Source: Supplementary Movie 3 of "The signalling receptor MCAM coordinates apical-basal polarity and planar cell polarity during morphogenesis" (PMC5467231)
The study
The authors ask how cells set up polarity while tissues take shape, using cultured human cells and zebrafish and Xenopus embryos. Part of the work examines how membrane receptors behave when cells are exposed to a gradient of the growth factor FGF4, used as a chemoattractant.

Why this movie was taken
It is one of three live-cell recordings from the chemotaxis assay; the other two follow MCAM. According to the methods, HEK293 cells were placed in a chamber slide with FGF4 (10 ng/ml source solution) added on one side. The signal (green) is endogenous FGFR1, an FGF receptor; the paper does not say how it was labelled for live imaging. Single panel, spinning disk confocal, 60x lens, one frame per minute. The printed clock runs from about 36 s to 35 min 40 s. Scale bar 10 µm. The side of the FGF4 source is not marked in the frames.

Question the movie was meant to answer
Where is FGFR1 in the cell during exposure to an FGF4 gradient, and does its distribution change over time?

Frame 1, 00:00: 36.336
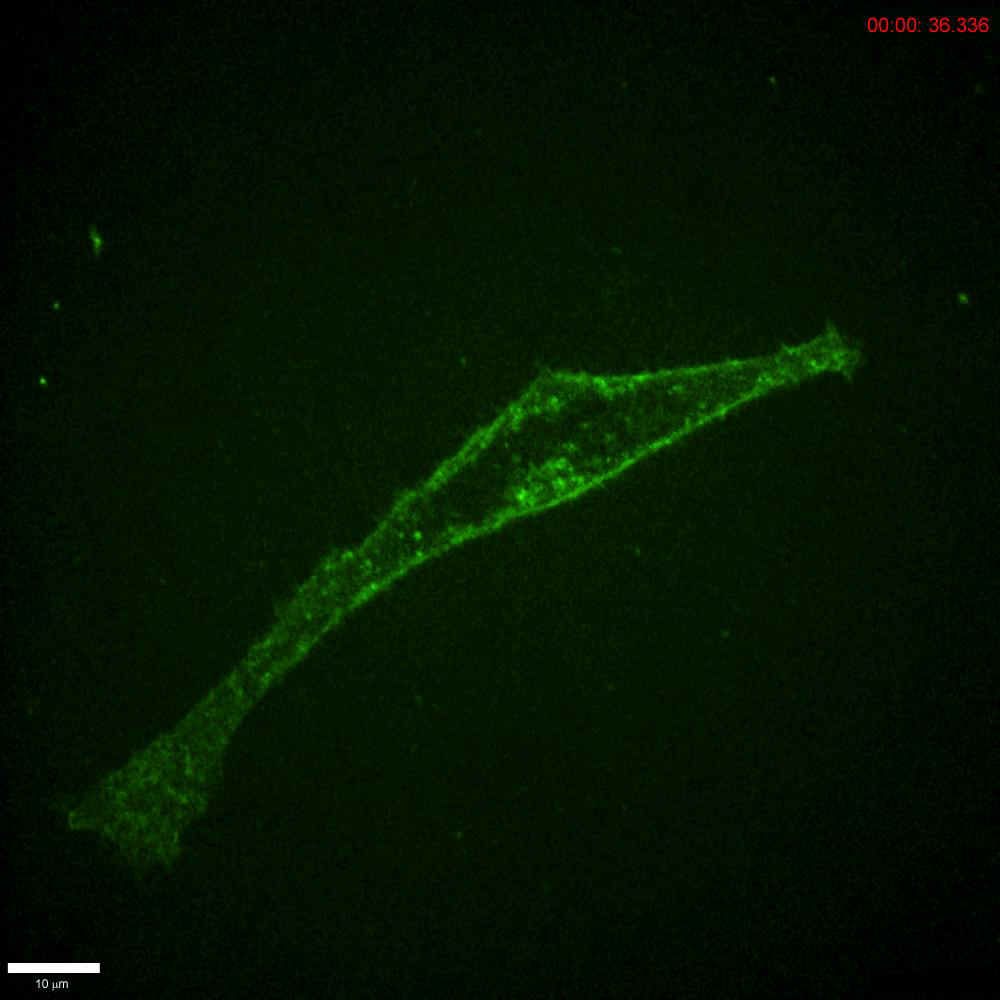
FGFR1 is a receptor tyrosine kinase: FGF, with heparan sulphate as co-factor, brings receptors together so that they phosphorylate each other and signal through Ras-ERK, PI3K and PLCγ. Receptor supply at the surface depends on secretion, endocytosis, recycling and lysosomal degradation. A cell reading an FGF4 gradient could therefore either keep receptors spread evenly and compare occupancy across its surface, or concentrate them on one side. This experiment tests which applies to FGFR1.

At the start, this single HEK293 cell is already morphologically polarised, stretched about 100 µm between a broad, fan-shaped end and a smaller, spiky one, both probably adhesive. FGFR1 outlines essentially the whole cell, with no obvious cap at either end. The side walls of the thick cell body look stronger partly because the membrane there is seen edge-on, whereas the thin fan shows its membrane face-on, so its weaker signal need not mean fewer receptors.

Inside, FGFR1 also sits in puncta, clustered against one long side of the cell body beside a darker area that is probably the nucleus. These could be Golgi, endosomes or stored post-Golgi vesicles, which one marker cannot separate; in other HEK293 cells, GFP-tagged FGFR1 sat mostly in post-Golgi vesicles (PMC10741464). With the source side unmarked, neither end can yet be called the front.

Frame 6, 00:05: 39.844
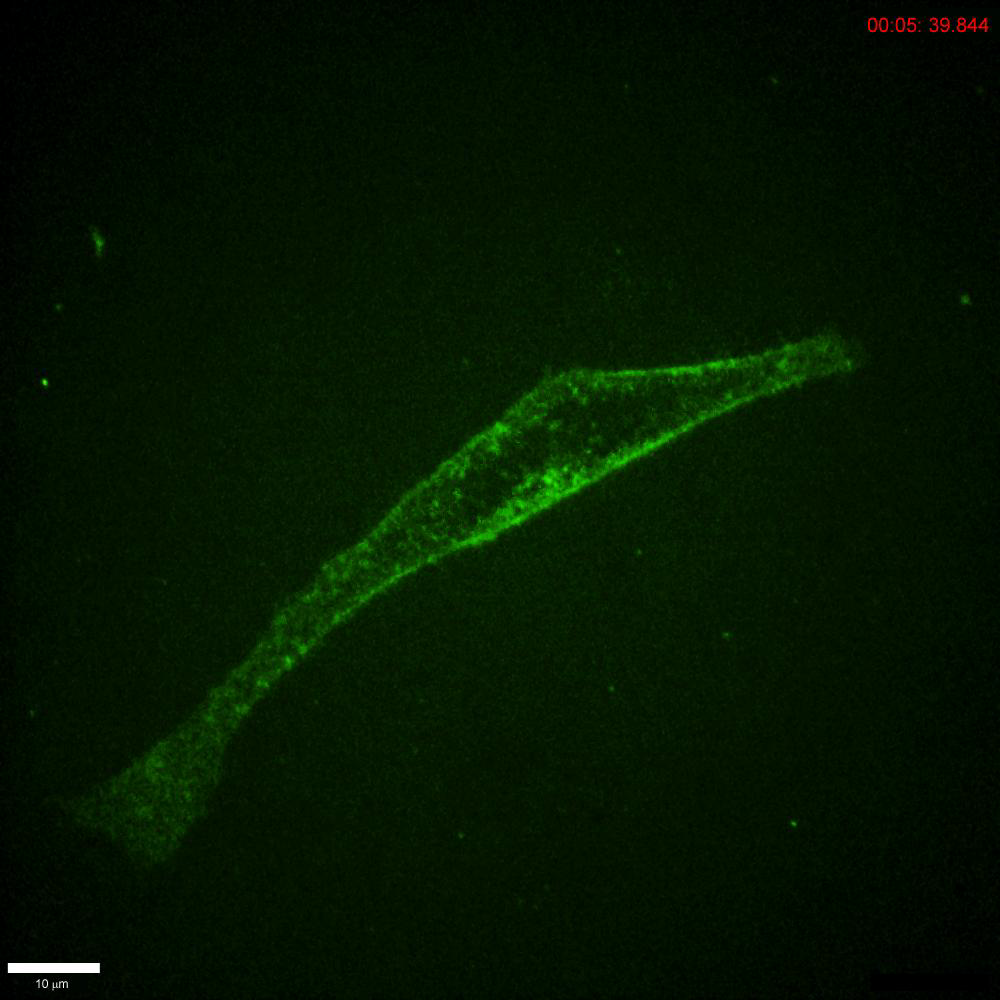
The cell holds its shape and position while FGFR1 keeps moving through its interior. Neither end advances or retracts clearly, and neither gains a receptor cap, so five minutes of recording gives no sign of FGFR1 being drawn to one end. The spikes at the smaller end and the edge of the fan look softer, but a slight focus shift upward could explain this as well as protrusion withdrawal.

The receptor puncta rearrange from minute to minute, too fast to follow individually at this frame rate, as expected of vesicles carried along microtubules. Their main cluster persists beside the same long side, which fits a stable Golgi or recycling centre, but it now lies flatter along that wall. The adjoining wall has looked stronger since about 3:40. Local delivery of receptor to the membrane is possible, but so are vesicles crowding beneath it or a steeper, more edge-on wall; this is not yet evidence of polarised FGFR1.

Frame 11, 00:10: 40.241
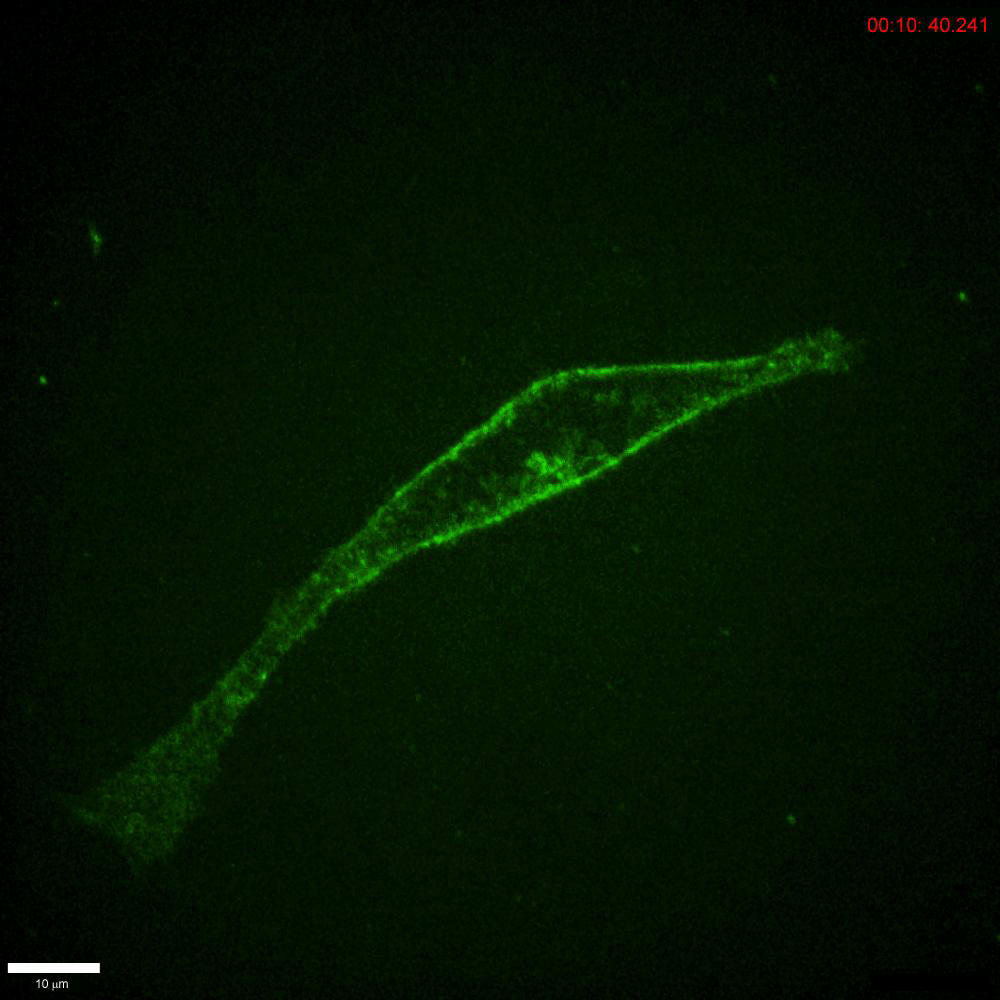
The cell slims both its necks while its tips and the widest part of its body hold. Between about 4:40 and 9:40 the cluster-side edge of the fan-side neck draws in by roughly 2 µm, and the smaller end's neck thins by about a quarter, so the body now tapers into concave flanks. Cortical tension between two anchored ends could do this, as could cytoplasm shifting out of the necks; specks on the glass stay about as sharp, so a focus shift alone is less likely. At 8:40 the cluster-side wall beside the pool also pushes out an FGFR1-lined bump about 1.5 µm long, gone a minute later, probably a small ruffle.

Neither end gains a receptor cap. The wall opposite the main cluster now carries a sharp, continuous line of receptor nearly as strong as the wall beside it, so the earlier one-sided strengthening no longer supports lasting local delivery. Scattered puncta in the cell body have thinned since about 6:40, whether by fusing with the membrane, gathering centrally or leaving the optical section.

The main pool persists as a tighter, branched cluster reaching inward from the same wall, a form that fits a tubular compartment without settling which. The spikes at the smaller end are distinct again, favouring focus over withdrawal for their earlier softening.

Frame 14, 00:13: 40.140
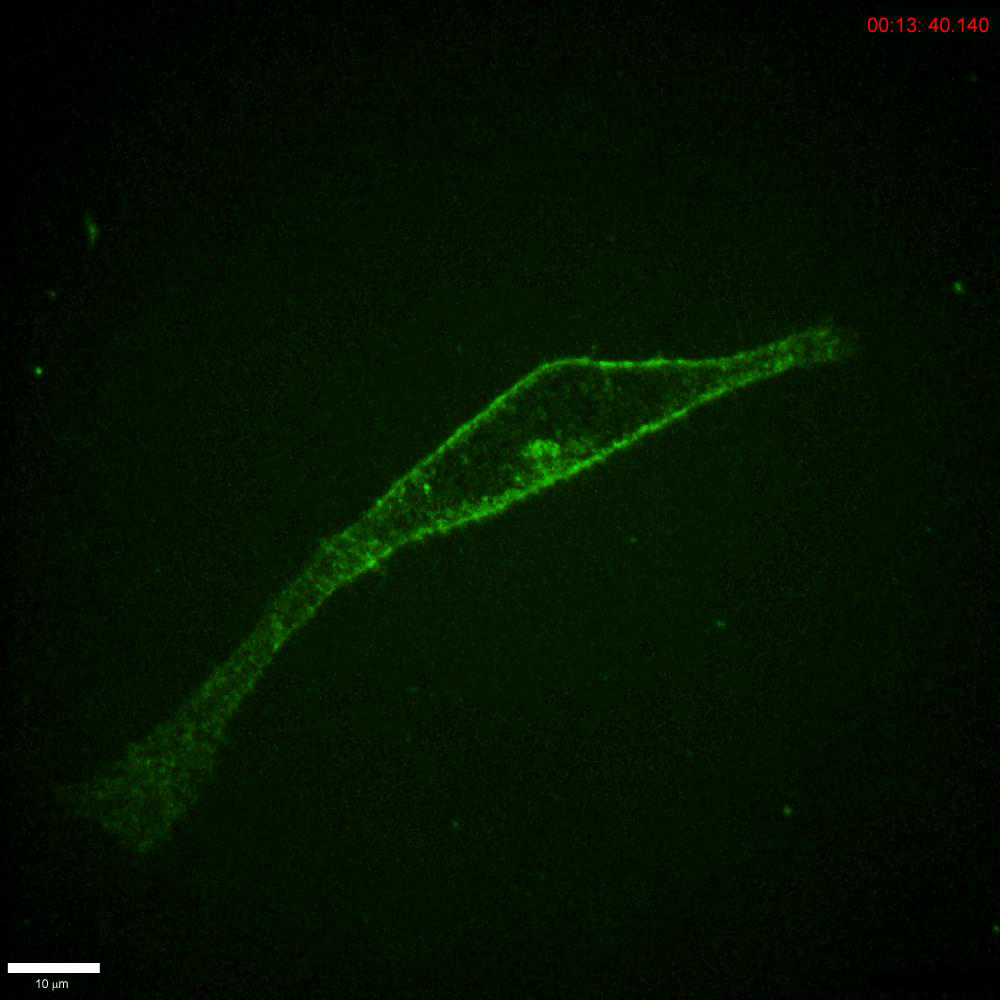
The cell keeps FGFR1 along both sides of its body and still builds no cap at either end. It does not migrate: its apparent shift is shared by the loose specks around it, so it is mostly stage drift. Its shape does change slightly. The wall opposite the main cluster bends into a sharper shoulder, and the two walls now meet nearer the body, lengthening the narrow neck toward the smaller end. Cortical tension between two anchored ends could do this, though a change in focal height would look similar and may also explain the fainter smaller end.

The main receptor pool loosens into scattered puncta, then appears as a compact, rounded knob in the same place. This fits a long-lived compartment whose membranes keep remodelling. A few puncta appear near the opposite wall on the fan side, and the cluster-side wall looks thicker there. These may be vesicles near the membrane, but their direction of travel is unresolved, so they do not show directed delivery.

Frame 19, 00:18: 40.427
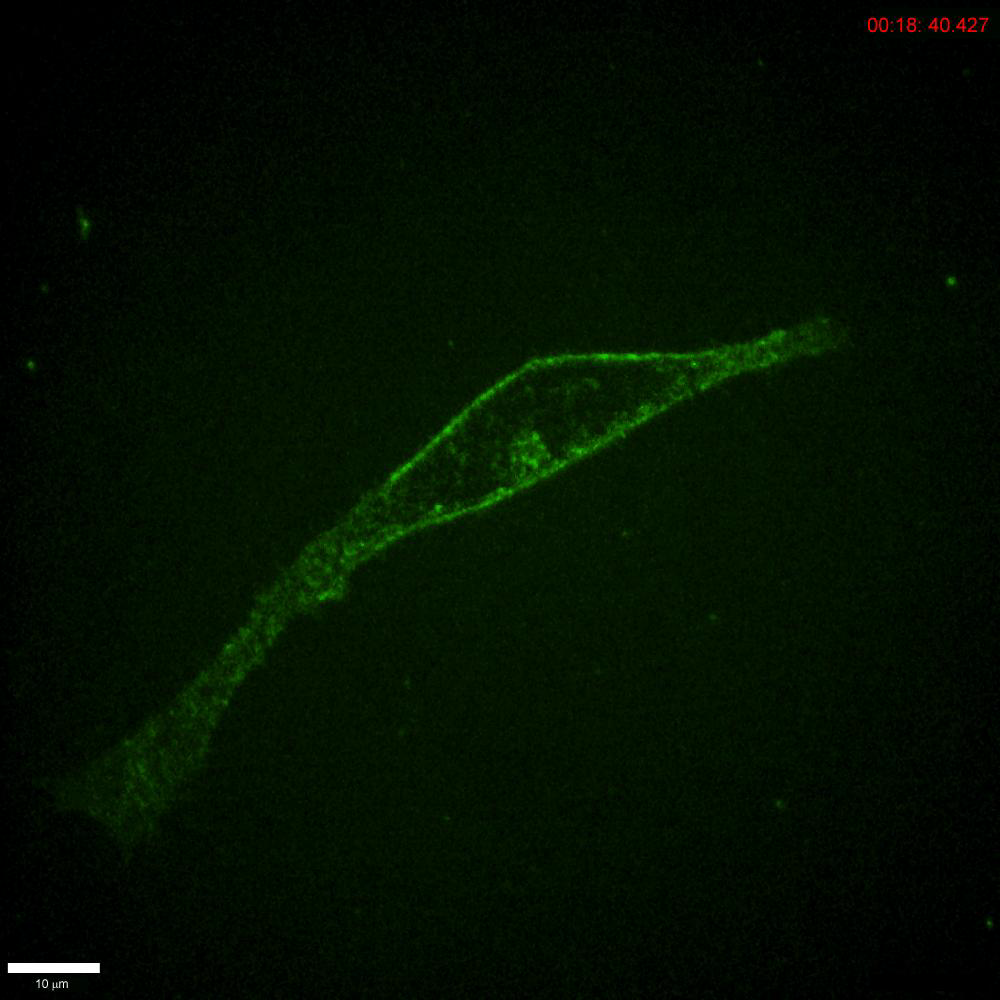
The cell keeps FGFR1 along both sides of its body, with no cap at either end and no net travel once stage drift is removed. Its clearest change is local: over the last two minutes, the cluster-side edge of the fan-side neck pushes out a thin FGFR1-bearing ridge at 17:40 and then a small flap, reaching about 1.5 to 2 µm beyond the earlier edge. This is probably a membrane ruffle or fold, driven by local actin assembly or slack surface. Its signal may simply reflect doubled membrane, so it need not mean receptor recruitment or a response to FGF4.

The earlier tapering has nearly stopped. The narrow part of the smaller end's neck lengthens by only about 1 µm, and the fan-side neck keeps its width apart from the flap, so any inward tension is no longer reshaping the body much.

The internal receptor pool spreads, condenses and loosens again within minutes without leaving its place, favouring continual remodelling of one compartment. The cluster-side wall has thinned again toward the fan, so its earlier thickening was transient and does not indicate sustained receptor delivery.

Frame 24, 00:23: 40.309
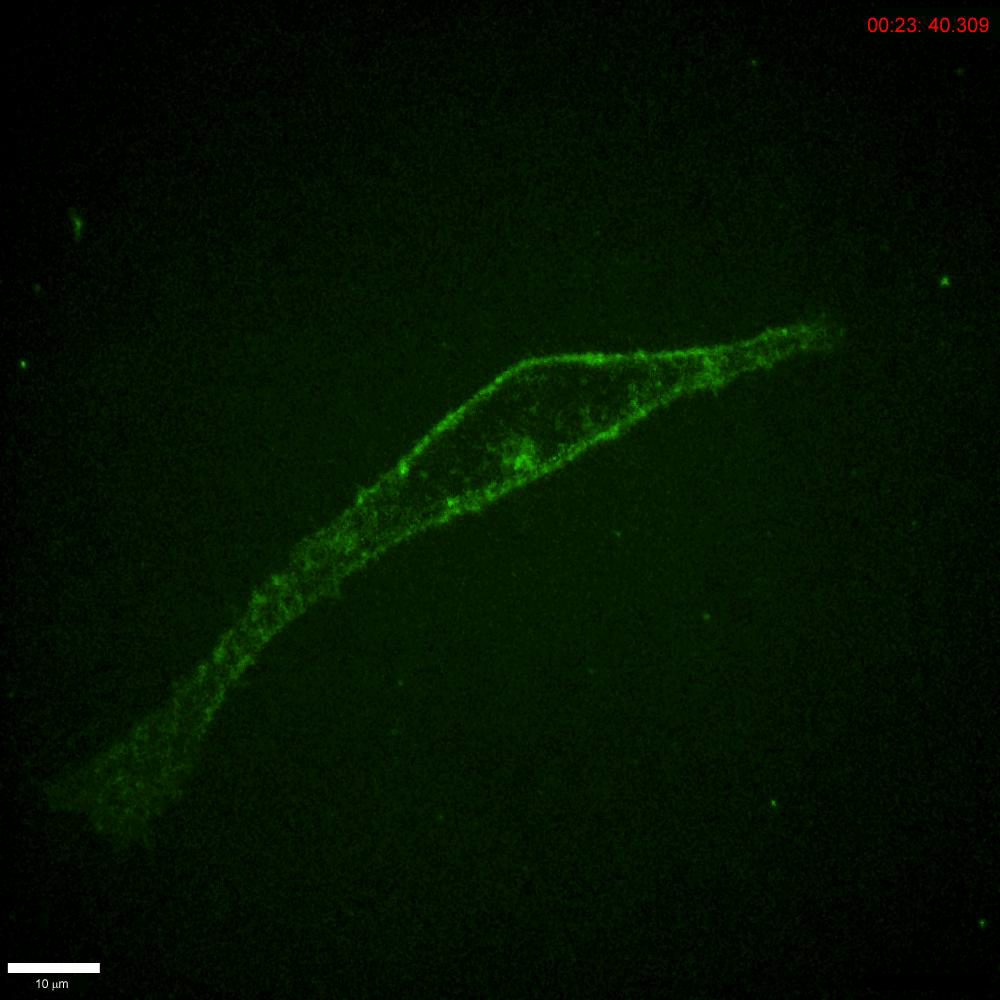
The cell flattens its flap to a low bump within about a minute, making it a transient ruffle or fold rather than the start of a new front. The fan-side neck does not return to its former width, however: its cluster-side edge settles about 1 µm farther out, reversing about half of the earlier narrowing there, while the smaller end's neck stays thin. Relaxing local tension or cytoplasm flowing back into the neck could do this; a higher focal plane alone is a poor explanation, because a rounded neck would usually look narrower in a higher section.

Short-lived FGFR1-rich bumps also appear elsewhere, including a bright one on the smaller end's neck at 20:40. By 23:40 both long sides look more beaded, with tiny projections where the body narrows toward the fan. Local actin remodelling or slack membrane probably roughens the surface, and folding or clustering beneath it could make the beads without new receptor delivery.

The internal receptor pool condenses into a short streak pointing inward from its usual wall, then becomes compact and slightly looser, again without relocating. With no sustained end cap and no migration, FGFR1 remains broadly distributed despite this local membrane activity.

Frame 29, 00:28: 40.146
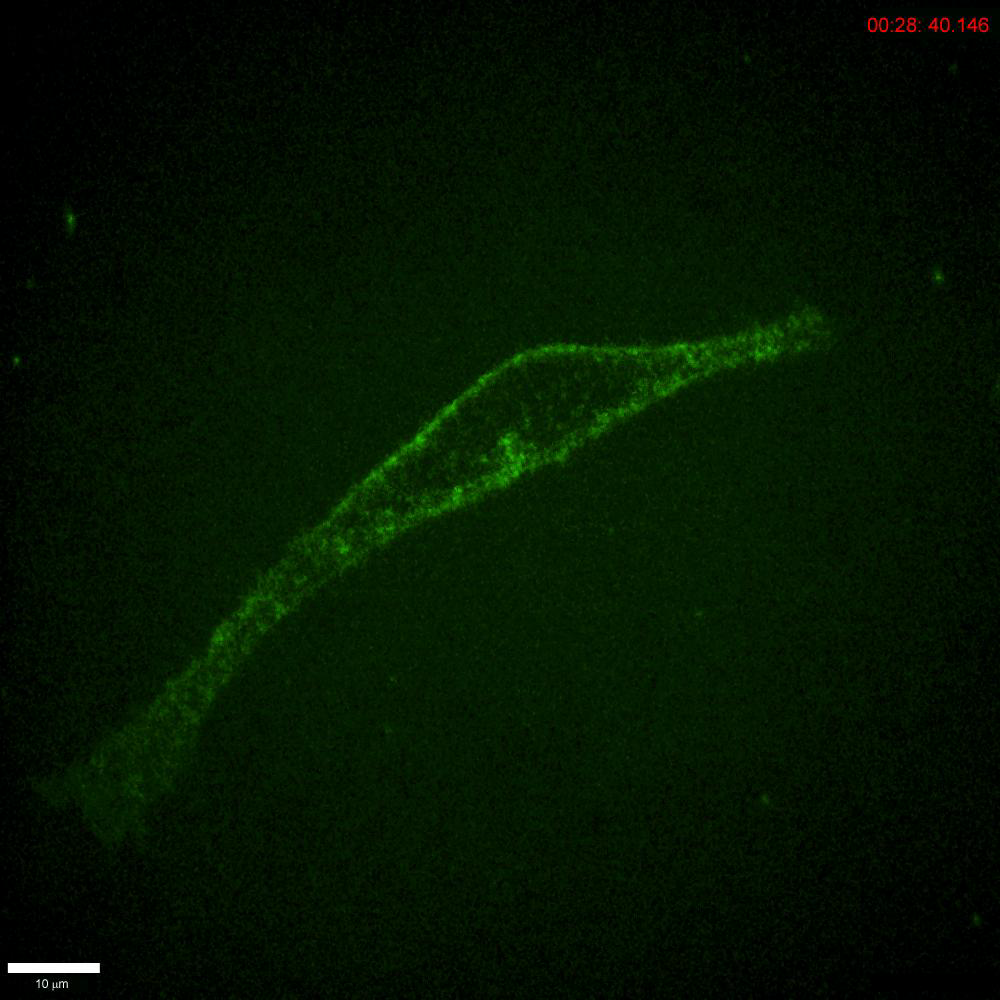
The cell smooths the roughened surface it had at 23:40: the bumps on the wall opposite the main cluster, where the body narrows toward the fan, are gone within about two minutes. Like the earlier flap, they were probably short-lived actin-driven folds. A bright FGFR1 spot where that wall meets the smaller end's neck lasts only a minute or two around 26:40 to 27:40, so it is not lasting recruitment.

The two walls now differ: the opposite wall remains a thin line, while the cluster-side wall broadens into a grainy band. Vesicles could be crowding beneath it, but a wall that slopes through the optical section would look the same, so more receptor on that side is not shown.

The internal pool spreads along its usual wall, then gathers into a short inward branch, still in place. The smaller end looks grainier, but its signal fluctuates between minutes. With drift removed, neither end clearly advances, and FGFR1 still forms no sustained cap.

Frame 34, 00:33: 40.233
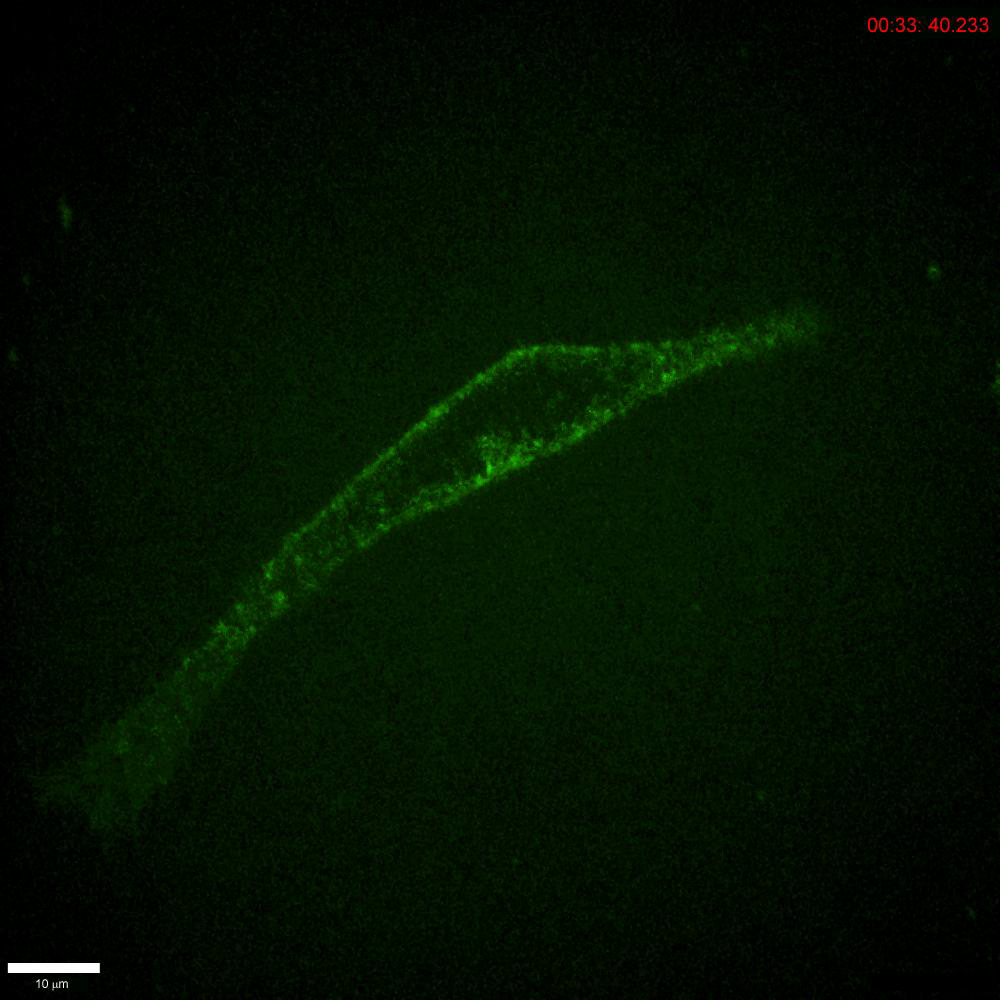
The cell keeps FGFR1 on both long sides and in its internal pool, and 33 minutes of recording still bring no receptor cap at either end. With drift removed, the body and both tips hold their places, so the cell has not migrated either.

The cluster-side wall first gains a grainy row of puncta running toward the fan, strongest around 30:40 to 31:40, then thins to a cleaner line. Vesicles may have crowded there and dispersed, but the optical section probably also rose: specks on the glass blur, both ends soften, and the fan-side neck now shows a hollow interior between two walls. The weaker fan signal is therefore not good evidence of receptor loss there.

The internal pool loosens, spreads along its wall, then regathers against it in the same place. A bright punctum near the smaller end's neck at 31:40 is gone a minute later, as expected of a moving vesicle. FGFR1 traffic thus continues without a lasting directional bias.

